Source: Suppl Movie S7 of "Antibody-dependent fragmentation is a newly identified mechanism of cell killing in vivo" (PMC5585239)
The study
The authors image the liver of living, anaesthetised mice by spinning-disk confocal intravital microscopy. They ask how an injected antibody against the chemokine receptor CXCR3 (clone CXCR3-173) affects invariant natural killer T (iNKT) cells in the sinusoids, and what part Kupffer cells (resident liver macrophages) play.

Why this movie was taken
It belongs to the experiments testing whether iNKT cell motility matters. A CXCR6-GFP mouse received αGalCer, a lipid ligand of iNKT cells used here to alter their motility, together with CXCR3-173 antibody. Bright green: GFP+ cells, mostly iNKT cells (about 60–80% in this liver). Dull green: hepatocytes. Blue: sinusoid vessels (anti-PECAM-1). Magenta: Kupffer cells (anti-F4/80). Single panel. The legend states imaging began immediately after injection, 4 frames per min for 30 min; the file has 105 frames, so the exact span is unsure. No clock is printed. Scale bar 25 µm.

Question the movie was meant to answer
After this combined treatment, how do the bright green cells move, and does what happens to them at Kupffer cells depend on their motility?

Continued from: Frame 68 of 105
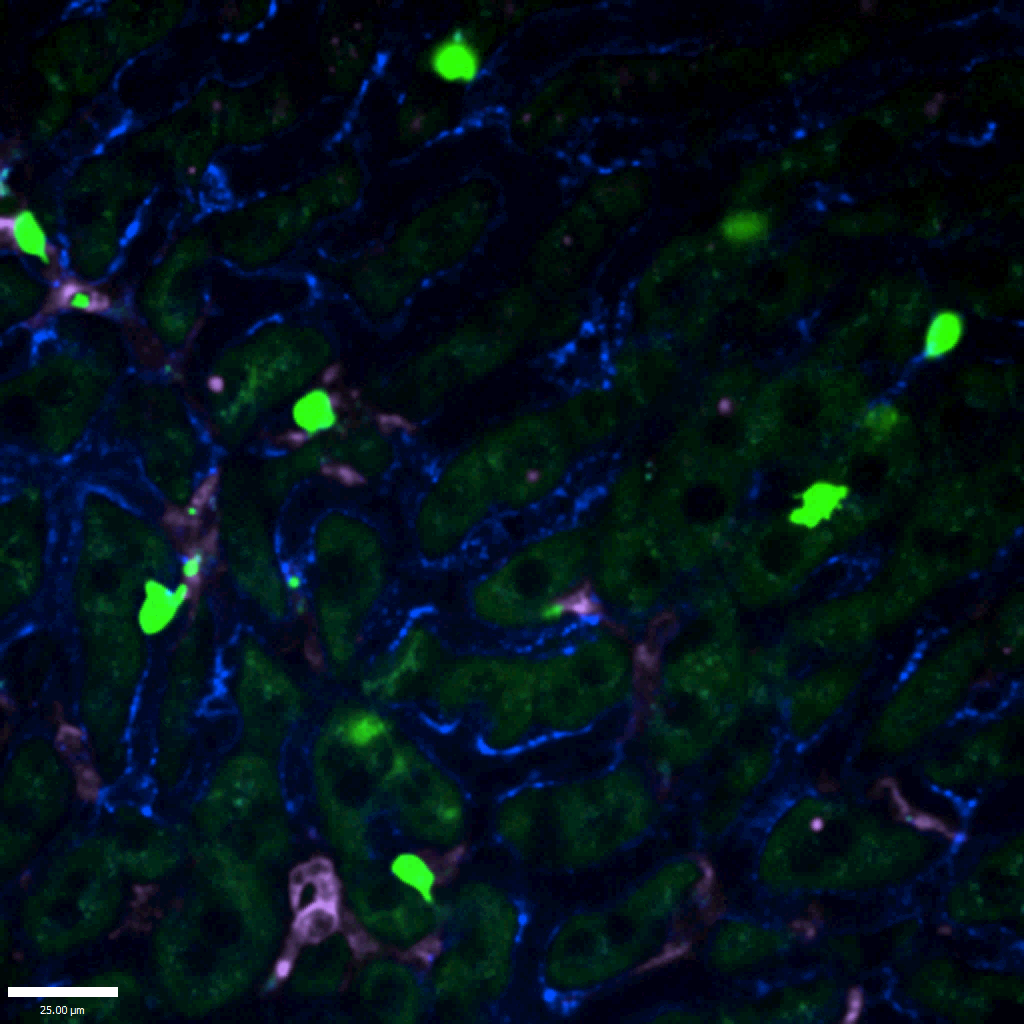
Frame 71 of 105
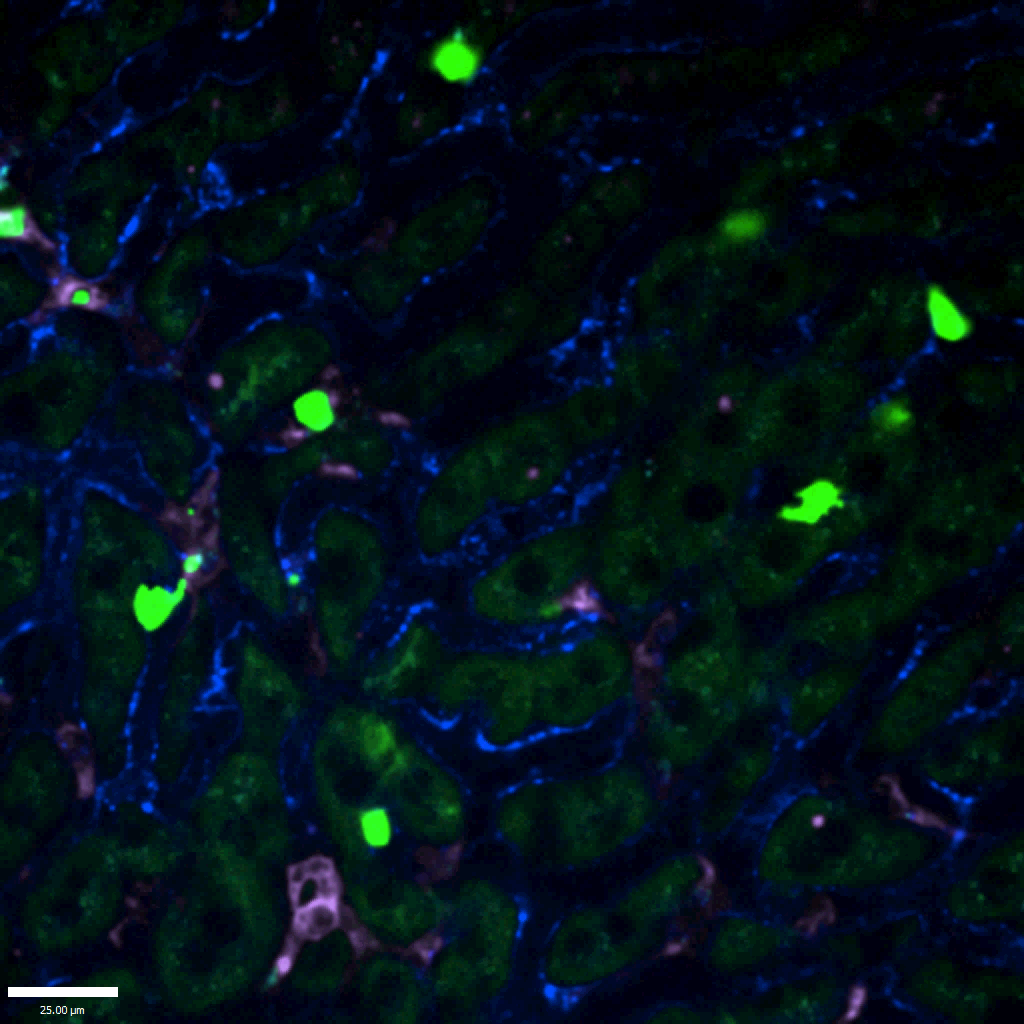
The freely crawling cells and the anchored cell now behave clearly differently. The GFP+ cell from the PECAM-1+ wall pulls in its trailing end and covers about 13 µm in roughly 45 s, leaving nothing visible at the F4/80+ process it tested, so that contact did not slow it. The faint cell ahead of it, beyond the hepatocytes, comes the other way. The recent arrival moves about 5 µm onward along F4/80 signal, partly leaving the field. Its bead stays on the first Kupffer cell with F4/80 around it, consistent with early internalisation, though one plane cannot prove that.

The tapered cell pulls back its body, and its arm narrows to a tip that almost touches the bead. The cell may be re-contacting its own piece, or a link may have persisted below what this plane resolves.

The irregular cell slows to about 4 µm, extending a narrow front. Its fragment continues to fade beside the first F4/80+ patch. Because it is also sliding out of the bright F4/80 signal, departure from the focal plane is at least as likely as quenching by acidification after uptake. The rounded and spiky cells remain in place and intact.

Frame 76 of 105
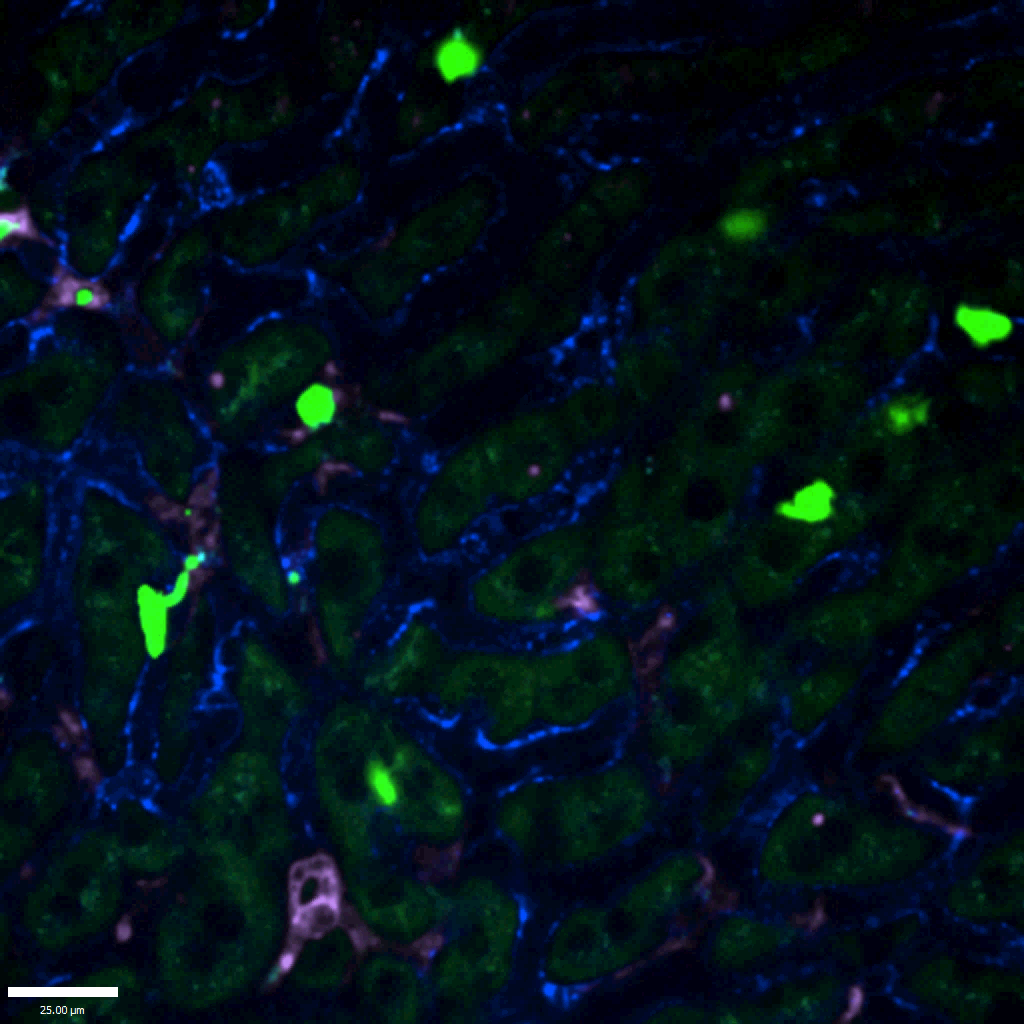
The tapered GFP+ cell regains its bead: a thick arm pushes up until it meets the piece on its Kupffer cell, and for about 30 s no gap can be seen between them. Either the earlier neck persisted too thin to resolve, or the cell has crawled back onto its own fragment; the movie cannot tell. Meanwhile the opposite end pushes about 6 µm along the sinusoid, so the cell pulls both ways without freeing itself.

The freed irregular cell turns instead. Within 15 s it sends a broad lobe sideways, then drags in the narrow arm I had called its front, moving about 8 µm over roughly 75 s. This fits actin-driven repolarisation with contraction of the old end. The cell from the PECAM-1+ wall fades out of the plane just as the second GFP+ cell, arriving from the opposite direction, brightens beside it. Both are visible separately for about 30 s, so this is two lymphocytes crossing paths rather than one cell blinking.

The recent arrival's bead stays bright inside F4/80 signal. The irregular cell's fragment does not: it has slid roughly 8 µm from where it was left and fallen to about a third of its earlier brightness, close to the surrounding hepatocytes. The rounded cell stays on its Kupffer cell; the spiky cell partly smooths but does not travel.

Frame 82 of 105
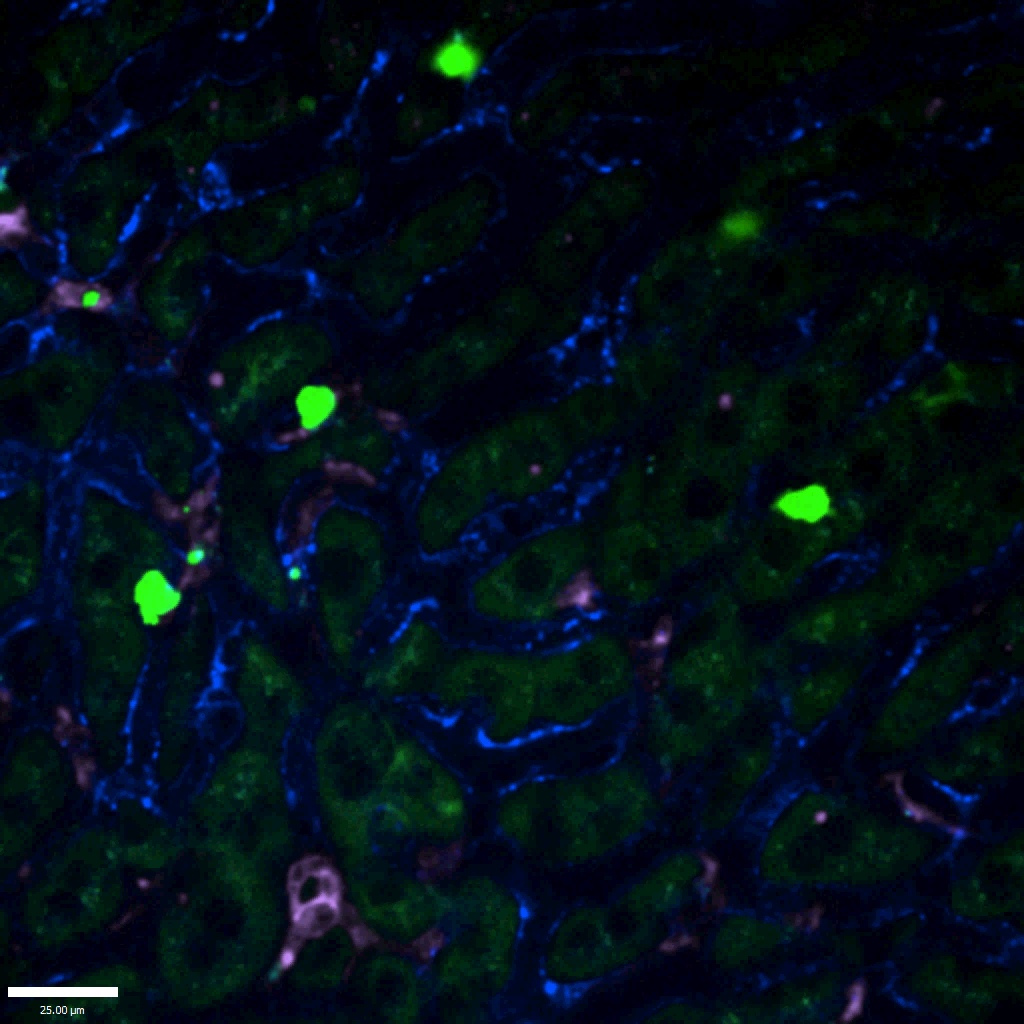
The tapered GFP+ cell parts from its bead again, this time by contracting rather than by crawling away. Its arm draws back within about 30 s, and no link is visible, while its opposite end pulls in by about 7 µm and the body rounds up. Loss of polarity with cortical contraction could explain both. The bead stays on its Kupffer cell and takes a compact round shape. The cell and bead have met and parted before, so the gap may not be final.

The freed irregular cell crawls at least 9 µm, leaving the field, and the recent arrival also disappears at the edge. The arrival's bead shifts 1–2 µm within F4/80 signal, consistent with carriage by the macrophage, although not proof of uptake. The irregular cell's fragment fades into the hepatocyte background several micrometres from its F4/80+ patch. Escape from the focal plane, quenching after uptake or loss downstream would look alike here. Nearby F4/80+ processes become more prominent, perhaps by extending or entering focus.

The second cell that met the one from the PECAM-1+ wall also fades, more likely leaving the plane than being digested. The rounded and spiky cells stay put, the latter becoming more compact.

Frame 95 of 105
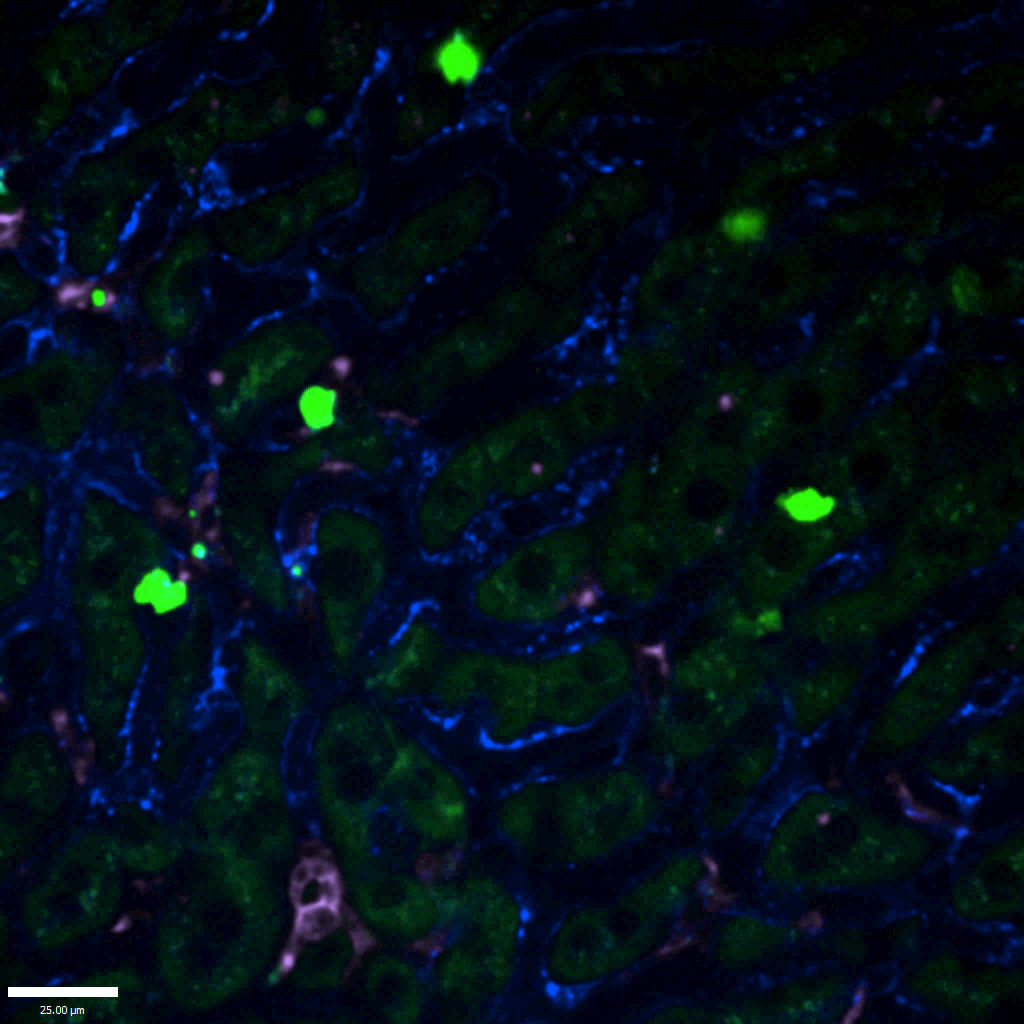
Motility and arrest continue side by side more than 20 min into the treatment, and Kupffer cells still show no visible uptake of a whole GFP+ cell. A crawling cell, either new or one that returned, rises into view beside the stationary spiky cell. It brightens and elongates within about 75 s, then slides roughly 13 µm in the next minute while fading. A gradual focus exit mid-crawl explains this better than death or quenching, since no F4/80+ cell touches it here.

The tapered cell repolarises: it flattens, sends a lobe back toward its Kupffer cell and reaches the F4/80 signal near its bead. No link to the bead reappears, so the separation looks more convincing, although the cell is not leaving.

The retained pieces have different fates. The tapered and arrival beads stay bright; the latter drifts nearly 2 µm within F4/80 signal, so it is held and perhaps carried inside the macrophage, but not visibly degraded. The tapered cell's small first speck also persists. The irregular cell's fragment is no longer distinguishable from the hepatocytes. The rounded and spiky cells remain intact, showing that prolonged arrest, even on a Kupffer cell, has not led to engulfment. F4/80 signal has weakened across the field, so faint late contacts could be missed.

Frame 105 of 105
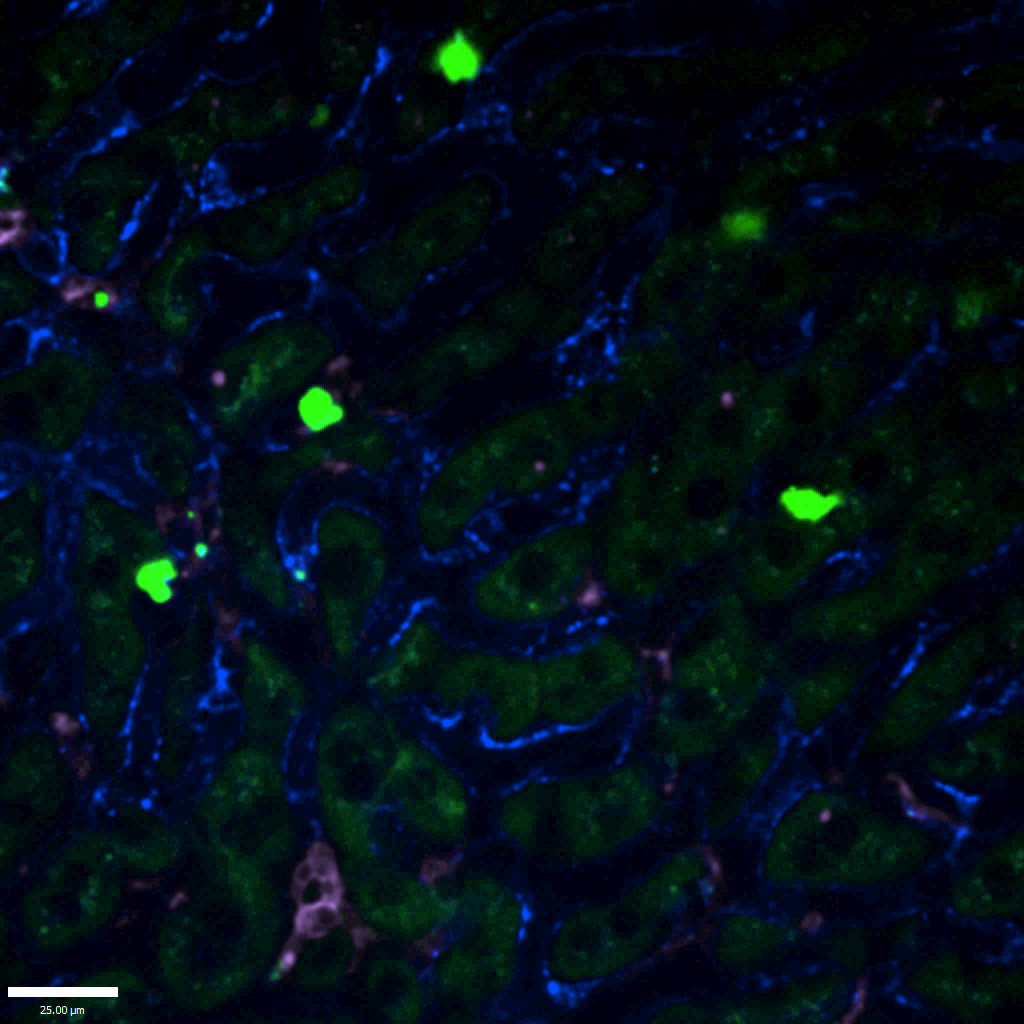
The tapered GFP+ cell does not re-engage its Kupffer cell. Over about 2.5 min it withdraws the lobe it had sent toward the F4/80+ process, briefly pushes another in a different direction, then compacts 3–4 µm farther back. No link to its bead reappears, which strengthens the case for separation, yet the cell still has not crawled off, so being free is not enough to restore patrolling. Persistent αGalCer signalling or damage from losing its rear could explain this.

The tapered and arrival beads stay bright and almost still, held but visibly undigested. About 10 µm from where the irregular cell left its fragment, and outside bright F4/80 signal, a GFP speck brightens over the last minute or so. It may be that fragment returning to focus, which would argue against digestion, or a different piece. The rounded cell only pushes out a blunt corner on its Kupffer cell, and the spiky cell extends and trims a prong in place.

By the end, pieces have come from the three cells that pulled against an anchor, two of them more than once, while the rounded, arrested cell left none. Motility may therefore promote fragmentation, perhaps through Fc receptor–mediated nibbling, but three cells and one arrested comparison cannot establish it, and no whole cell was visibly engulfed.

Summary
Lymphocytes crawl along liver sinusoids by pushing out a front and releasing the rear, passing Kupffer cells that can bind them. Here (times at 4 frames/min) arrest was incomplete. One GFP+ cell stayed rounded on its Kupffer cell and two others stayed in place, none straying more than about 4 µm, while several crawled at about 8–18 µm/min. Three cells pulled against tips held in F4/80 signal and left pieces. The recent arrival left a speck near 7 min, crawled back over it, then left a larger bead near 15 min. The tapered cell left a speck near 10 min and a bead near 14.5 min, which it touched again around 19 min before parting. The irregular cell's tether reached about 18–20 µm by 5 min; the cell reversed and changed branch before it broke near 12 min. Its fragment later slid off the F4/80+ patch and faded between about 15 and 20 min; a GFP speck reappeared about 10 µm away in the last minute. The other two beads and the tapered cell's speck persist. The irregular and arrival cells crawled on; the tapered one stayed nearby. No whole-cell engulfment was visible.

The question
Partly. Motility under the combined treatment was mixed: some cells stayed put while others crawled, sometimes tethered to Kupffer cells (frames 17–26). Complete arrest need not be expected yet, since αGalCer alone is reported to stop patrolling iNKT cells within an hour [PMC7527534]. The movie supports a link between pulling and fragmentation. All three cells that pulled against a lasting anchor left pieces (frames 28–41, 49–55, 58–65), whereas the rounded cell on its Kupffer cell left none visible through frame 105. Movement alone was not sufficient: another crawler touched an F4/80+ process and left cleanly (frames 65–71). Nor was net migration necessary, because the tapered cell shed its speck while only retracting an arm. A plausible reason is polarity: on antibody-coated B cells, the antibody gathers at the uropod, where macrophages grip and nibble [PMC3022012], so a motile cell would present a loaded rear. That was not imaged here. The other two stationary cells lacked clear Kupffer contact, so they test little. With few cells, one plane, fading F4/80 signal and no comparison treatment within this movie, causation and each treatment's effect remain unresolved.

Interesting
First, the irregular cell lost its rear yet resumed crawling (frames 55–68), whereas the tapered cell stayed nearby after separation (frames 78–105). Shedding may be survivable, with recovery depending on what is lost or on continued αGalCer signalling. I am fairly confident of the difference, not its cause. Membrane, calcium and viability reporters, followed for hours, would test it.

Second, shedding came in sizes: tiny specks (frames 28–41) before the larger beads, and cells came back to touch their own pieces (frames 51–55, 75–77). This looks more like repeated nibbling than one rupture. Another bead, near a PECAM-1+ wall, came into view at frames 47–50 with no cell attached, so some losses happen unseen. Confidence is moderate. Fast volumetric imaging with a membrane label would trace their origins.

Third, the tapered cell's bead and the bead near the PECAM-1+ wall gain anti-PECAM-1-channel signal late in the movie, while the equally bright arrival bead loses it. That makes simple GFP bleed-through unlikely, but overlap with nearby stained endothelium could explain it as well as a shared compartment with internalised antibody. Confidence is low. Lysosomal and pH reporters and Fc-receptor blockade would separate uptake from surface retention.

